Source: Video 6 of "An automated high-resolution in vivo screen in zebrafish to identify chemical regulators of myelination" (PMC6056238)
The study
The authors automate confocal imaging of living zebrafish larvae and test how added compounds affect oligodendrocytes, the myelin-making cells of the central nervous system, and their progenitors (OPCs).

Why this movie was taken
To follow the oligodendrocyte lineage over time in animals given SKP2-C25, a reported inhibitor of the Skp2 SCF ubiquitin ligase. Top panel: control (labelled DMSO, 1%). Bottom panel: SKP2-C25 in 1% DMSO, from 48 hours post-fertilisation (hpf); dose not stated for this movie. Both are anaesthetised Tg(olig2:GFP), Tg(sox10:mRFP) double transgenics: green is the olig2 reporter, magenta the sox10 reporter; OPCs were followed with this pair of reporters. Each frame is a maximum projection through the full depth of the middle spinal cord (around somite 15; the full imaged field is 425 µm long), registered to reduce drift. Caption time span 58 to 70 hpf; stacks were taken every 14 min, but the frame count does not match this exactly, so time per movie frame is uncertain. No clock or scale bar.

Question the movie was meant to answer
How do OPCs in the dorsal spinal cord behave over this period, and does this differ between control and SKP2-C25-treated animals?

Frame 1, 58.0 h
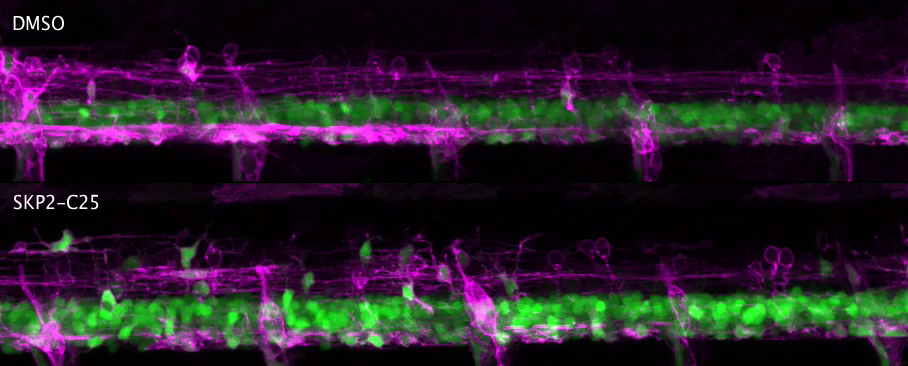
In the zebrafish spinal cord, the ventral pMN domain makes motor neurons first and then oligodendrocyte precursors. The dense olig2:GFP band contains these progenitors and their neuronal progeny, so olig2 alone does not identify an OPC. OPCs also express sox10; they leave the band, move dorsally, probe axons with motile processes, and then divide or differentiate into myelinating cells. The sox10 reporter also marks the neural crest-derived cells and glia probably forming the segmental columns beside the cord, and longitudinal axons and round dorsal cells, likely neurons.

Skp2 normally helps an SCF ligase degrade cell-cycle inhibitors such as p27, so blocking it might be expected to favour cell-cycle exit. The movie asks how it alters OPC emergence and behaviour.

Ten hours into treatment, the two animals already differ. The control has two clear olig2-positive cells at or just above the band and a few fainter ones among its sox10-positive dorsal structures, whereas about fifteen lie above the treated band. Several of these also carry sox10 signal and processes, as expected of OPCs that have already migrated. Early exit, extra production or a difference in developmental stage could explain this; the brighter treated band may also make faint cells easier to detect.

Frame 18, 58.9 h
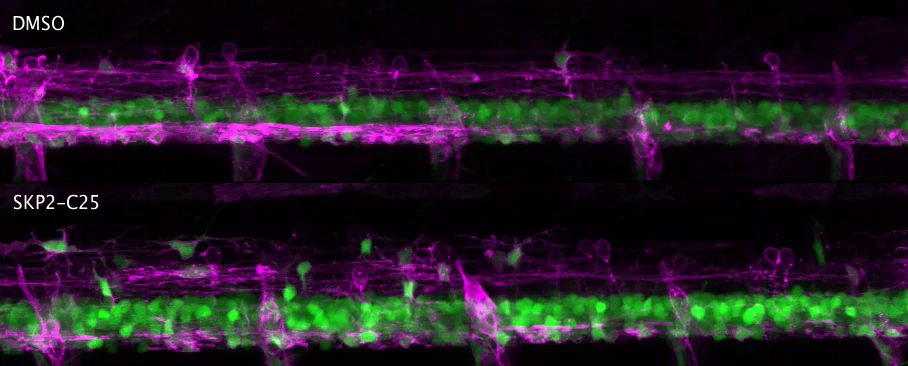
OPCs in both animals are now migrating dorsally, so the control's scarcity of dorsal cells does not reflect a failure to move. Two control cells carrying both reporters climb from near the olig2 band, one about 11 µm into the dorsal axon tracts and the other about 17 µm to their dorsal edge. The first stretches, shifts its soma dorsally while a process trails behind, then flattens among the axons. This pattern suggests the cytoskeleton pulls the soma along a leading process.

In the treated cord, at least two cells also shift dorsally. Two already at the dorsal edge mostly stay in place, flattening and reshaping their processes, probably sampling axons. I see no clear division in either animal, and the number of cells above each band hardly changes, so the treated cord's larger population comes from its head start, not from new cells during this interval. Whether the drug caused that head start remains open.

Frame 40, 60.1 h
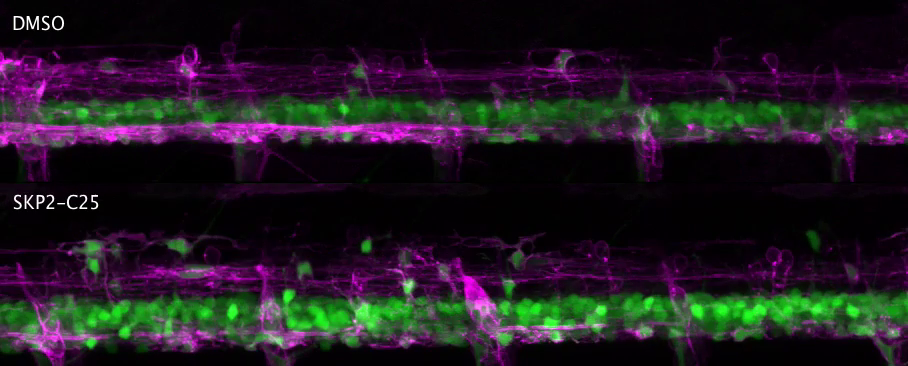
OPCs are still dispersing, and their movement comes in bursts. In the control, one cell leaves the olig2 band late in the interval: it appears as a narrow spindle just above the band, then sits among the dorsal axons one or two frames later, about 15 µm up. Two fainter cells carrying both reporters also appear between the band and the dorsal tracts, so the control is beginning to populate the dorsal cord.

In the treated cord, an OPC that had been probing from the dorsal edge travels nearly 20 µm along the cord. Its rear processes draw into a compact, sox10-bright mass that shrinks as the soma advances, probably as rear membrane is pulled in during migration. A neighbour climbs about 10 µm to meet it, so this close pair formed by convergence, not division. In other work, OPCs often withdraw after contact.

Another treated cell emerges above the band, so SKP2-C25 has not stopped emergence or migration. I see no clear division in either animal.

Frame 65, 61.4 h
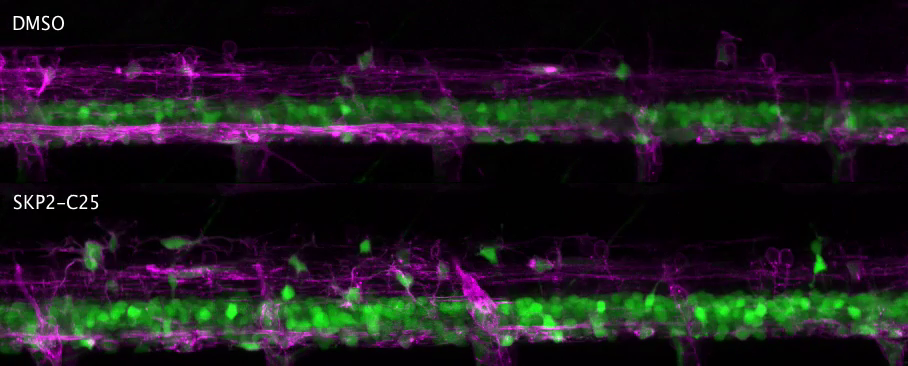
OPCs keep colonising the dorsal cord in both animals, and the control is catching up through migration. One control OPC jumps about 7 µm above the olig2 band, then pauses. Another climbs roughly 15 µm to the dorsal edge behind a branched sox10-positive process. A third drops from the dorsal edge into the axon tracts and stretches along them, probably sampling axons; this shape alone does not show differentiation.

A fourth control OPC moves about 10 µm along the cord, trailing a compact, sox10-bright mass that shrinks as the soma leaves. The treated cells do the same, so this rear retraction looks like ordinary OPC migration, not a drug effect.

In the treated cord, one OPC climbs to the dorsal edge while its neighbour moves away along the cord, perhaps repelled by contact. Elsewhere, a cell just above the band appears to rise beneath an olig2-positive dorsal cell, so this new pair more likely formed by convergence than division. SKP2-C25 still permits emergence, and I see no clear division in either animal.

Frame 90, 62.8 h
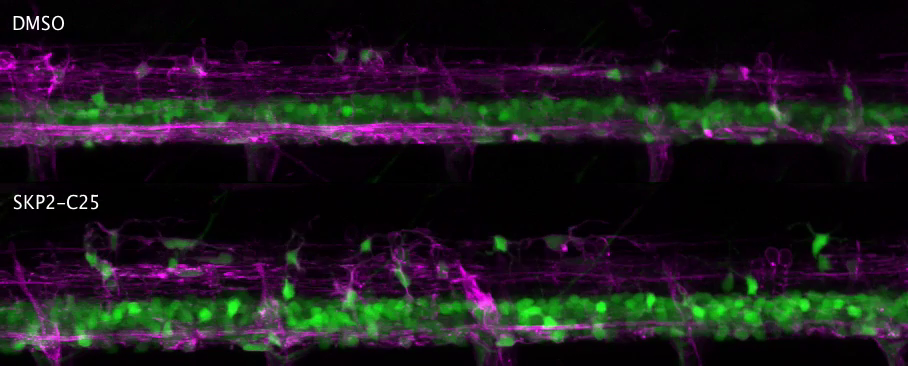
OPC emergence is now visible in both animals. In the control, a cell pushes out of the olig2 band within about half an hour, tapers dorsally and then pauses on the band's edge, and others appear above the band farther along the cord. Another control OPC climbs about 12 µm to join a neighbour at the dorsal edge, so that pair forms by convergence. The OPC stretched among the axons thins as its bright sox10 patch disperses, perhaps by spreading membrane along them.

In the treated cord, two cells leave the band near each other, one about half an hour after the other. An OPC turns upright, climbs about 10 µm, then flattens dorsally, leaving a small sox10-bright mass below. In a stacked pair elsewhere, the brighter, lower OPC climbs about 10 µm while its dimmer partner sinks, so the two appear to slide past each other.

The pair that converged earlier at the dorsal edge slides into overlap, looks like one sox10-capped cell for about half an hour, then draws apart as two again. Two cells enter this contact and two leave it, so it is not a division. I see no clear division in either animal.

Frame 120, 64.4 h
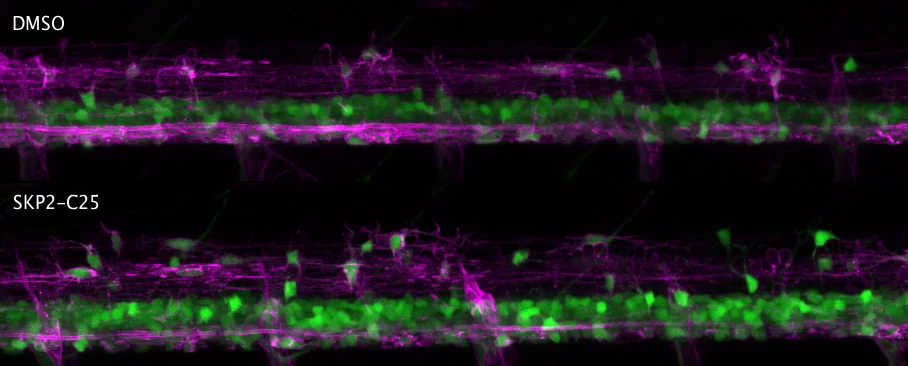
OPCs in both animals move mainly by shifting the soma along a process already laid down. In the treated cord, one OPC rounds up from a spindle, follows its curved dorsal process about 15 µm to the dorsal edge, and keeps a thin ventral process that withdraws only near the end. This suggests the cytoskeleton moves the nucleus before the rear adhesion is released. A neighbour pauses above the band for half an hour, then climbs 10–15 µm within two frames behind a sox10-bright rear mass. Farther along, another climbs about 20 µm.

Control OPCs do the same: one sprouts branched sox10-positive processes dorsally before its soma jumps up between them, and another leaves the band's margin for the dorsal edge.

Migration also reverses. A treated OPC leaves the dorsal edge for the axon tracts, and a previously converged control pair separates, which fits continued axon sampling. I see no clear division, and no sign that SKP2-C25 impairs migration.

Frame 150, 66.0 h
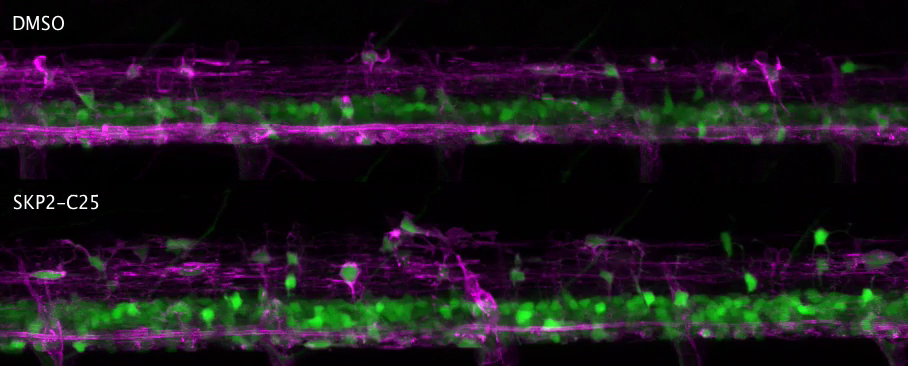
OPCs in the treated cord are relocating among the dorsal axons. One glides about 15 µm along the cord, away from its neighbour, behind a sox10-bright rear mass, then stretches out again. Another holds the dorsal edge for most of the interval, then shifts about 6 µm in its last step, leaving a bright sox10 mass. An olig2-positive body now lies beside that mass, but a nearby small cell has vanished from its old place, so convergence explains this pair better than division. A third cell leaves the dorsal edge and thins as it descends about 8 µm.

One treated OPC in the axon tracts rounds up with a brighter sox10 rim. It could be preparing to divide or merely shortening its processes.

In the control, narrow olig2-positive cells newly project from the band, so emergence continues. One OPC goes the other way: it descends about 12 µm from the dorsal tracts along its ventral process, its sox10-bright mass now on the dorsal side, and sinks into the band's upper margin. The mass again marks the cell's rear, and arrival in the dorsal cord is not final. I see no completed division in either animal.

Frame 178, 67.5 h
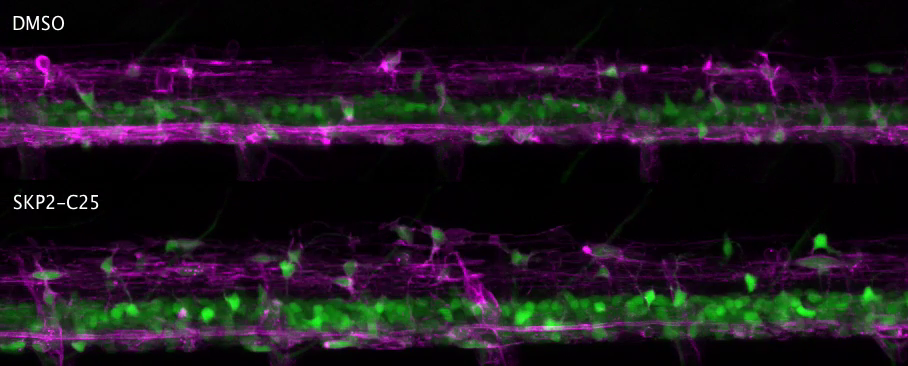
An OPC in the treated cord divides among the dorsal axons, the first clear division. The cell that had rounded up within a brighter sox10 rim is replaced, in the very next stack at about 66.3 h, by two olig2-positive bodies stacked dorsoventrally, with sox10-bright membrane between them; each covers a little under half of the parent's area. No neighbour arrives to explain the second body. The sisters remain close and regrow processes within about an hour, so the earlier rounding was mitotic preparation. SKP2-C25 therefore does not block all OPC division; this cell may already have passed G1/S, where p27 acts, or inhibition may be partial.

Other treated OPCs keep migrating. One glides nearly 30 µm along the cord and flattens among the axons; another jumps about 12 µm along the dorsal edge, trailing a sox10-bright mass, while a neighbour rises near its old place. That pair and a bright pair closer to the division form by movement.

In the control, an olig2-positive cell at the band's edge climbs about 7 µm late on, and a dorsal OPC shifts along the cord. I see no control division.

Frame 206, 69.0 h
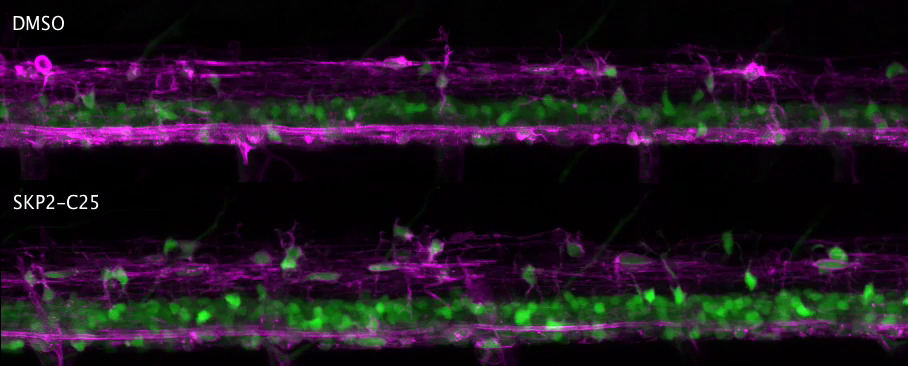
A second OPC divides in the treated cord, the axon-aligned spindle that earlier glided away from its neighbour. Around 67.9 h it shortens and rounds as its sox10 rim brightens, then gives way to two olig2-positive bodies lined up along the axons. By 68.8 h they lie about 11 µm apart, each covering about half the parent's area, one a spindle and the other compact. A cell below stays in place throughout, so it is not the second body.

The first division's sisters disperse in opposite directions along the axons, which supports both being viable, motile OPCs. The ventral sister leaves within about half an hour, gliding roughly 10 µm behind a brief sox10-bright rear mass. The dorsal sister holds its place for about an hour while a process extends the other way, then its soma follows for about 15 µm. Neither sister's spindle shape shows differentiation.

A nearby treated OPC drops about 8 µm along its ventral process and sprouts branches. Elsewhere a bright dorsal OPC descends onto an axon-aligned one, so that pair forms by convergence.

In the control, one cell leaves the band, another sends a branched sox10-positive process past the dorsal tracts, and a rounded dorsal OPC flattens along them. I see no clear control division.

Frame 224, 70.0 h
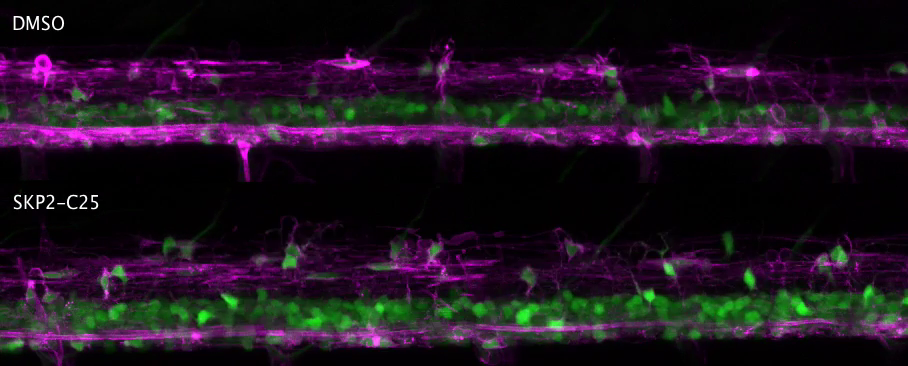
OPCs keep rearranging to the end in both animals, mostly by the same burst-like migration. The control's sox10-bright dorsal OPC glides about 20 µm along the axons, its bright mass always at the rear, then regains a spindle shape. A faint olig2-positive cell newly rises above the control band, so emergence has not finished.

In the treated cord, an OPC at the band's edge climbs about 13 µm late on and meets an axon-aligned OPC that has slid roughly 20 µm toward it; this pair forms by convergence. One sister of the 68 h division drops to the band's edge with its sox10-bright mass behind it.

The spindle lying beneath a bright neighbour rounds up at about 69.2 h with a strong sox10 rim, and one stack later two sox10-rimmed bodies replace it and move apart. This is a probable third division, though crowding hides part of one body. Another treated OPC rounds, briefly shows two sox10-bright lobes and shrinks; with only one body clear afterwards, it stays unresolved.

The treated cord still holds more dorsal OPCs, so SKP2-C25 abolishes neither migration nor division here. One animal per condition cannot show whether the drug caused the surplus.

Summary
Progenitors in the ventral olig2:GFP band give rise to OPCs, which climb into the dorsal axon tracts, probe axons with sox10-positive processes and spread out. Movement comes in bursts: the soma follows a leading process, often with a sox10-bright mass drawn up behind it. At 58.0 h the treated cord already held about 15 olig2-positive cells above the band, against about 5 to 8 in the control, most of them faint. From 58.9 h OPCs migrated in both animals, and new cells left both bands, including around 62.8 h. By 64.4 h the control's dorsal cord was clearly filling. OPCs then moved along the tracts, converged, separated and reversed; by 66.0 h one control OPC had returned to the band. In the treated cord, one OPC rounded up around 66.0 h and divided by 66.3 h, and its daughters dispersed by 69.0 h. A second divided at about 68 h, and a third probably did near 69.5 h. At the end, I count roughly 16 to 20 cells above the control band and 20 to 27 above the treated one.

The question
The movie answers this partly. Dorsal OPCs in both animals emerge, migrate in bursts, sample axons and redistribute (60.1, 64.4 and 70.0 h), in the window when zebrafish OPCs mainly migrate, 55 to 72 hpf [PMC8473979]. The treated animal has more dorsal cells throughout, but most of the difference is present at 58.0 h, and the control narrows it by emergence and migration. Only the treated cord showed convincing divisions (66.3 and 68 h), plus one probable (69.5 h). That could reflect more proliferation, an older OPC population, or simply more cells in which to see it; with so few cells, none in the control could be chance. SKP2-C25 therefore did not abolish emergence, migration or division here. One animal per condition, no pre-treatment frames, brighter treated GFP and overlap in projection prevent attributing the surplus to the drug.

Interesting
1. Migrating OPCs in both animals gather a sox10-bright rear mass that shrinks as the soma advances, or stays behind. It lies dorsally when a cell descends, so it marks the rear whatever the direction. It may be retracted membrane pulled in by actomyosin. I am confident of the pattern, not the mechanism. Test: image membrane and myosin reporters quickly, and inhibit myosin II in single OPCs.

2. The sox10 signal in the control's segmental columns falls by more than half by 62.8 h and mostly stays low, while its ventral longitudinal tract dips by about a third and then recovers by 70.0 h. The treated tract dips and hardly recovers, and the olig2 band dims by roughly 40% in both animals. Bleaching may explain the shared decline, but not the control tract's recovery, which suggests renewed reporter expression, myelinating glia joining the tract, or tissue shift. Moderately sure. Test: compare with unimaged siblings, and add neuronal and myelin reporters.

3. Thin olig2-positive fibres, spaced about one segment apart, become clear outside both cords by 64.4 h. They are probably motor axon branches in muscle, growing or filling with GFP. Moderately sure. Test: use a motor-neuron reporter and check depth in unprojected stacks.

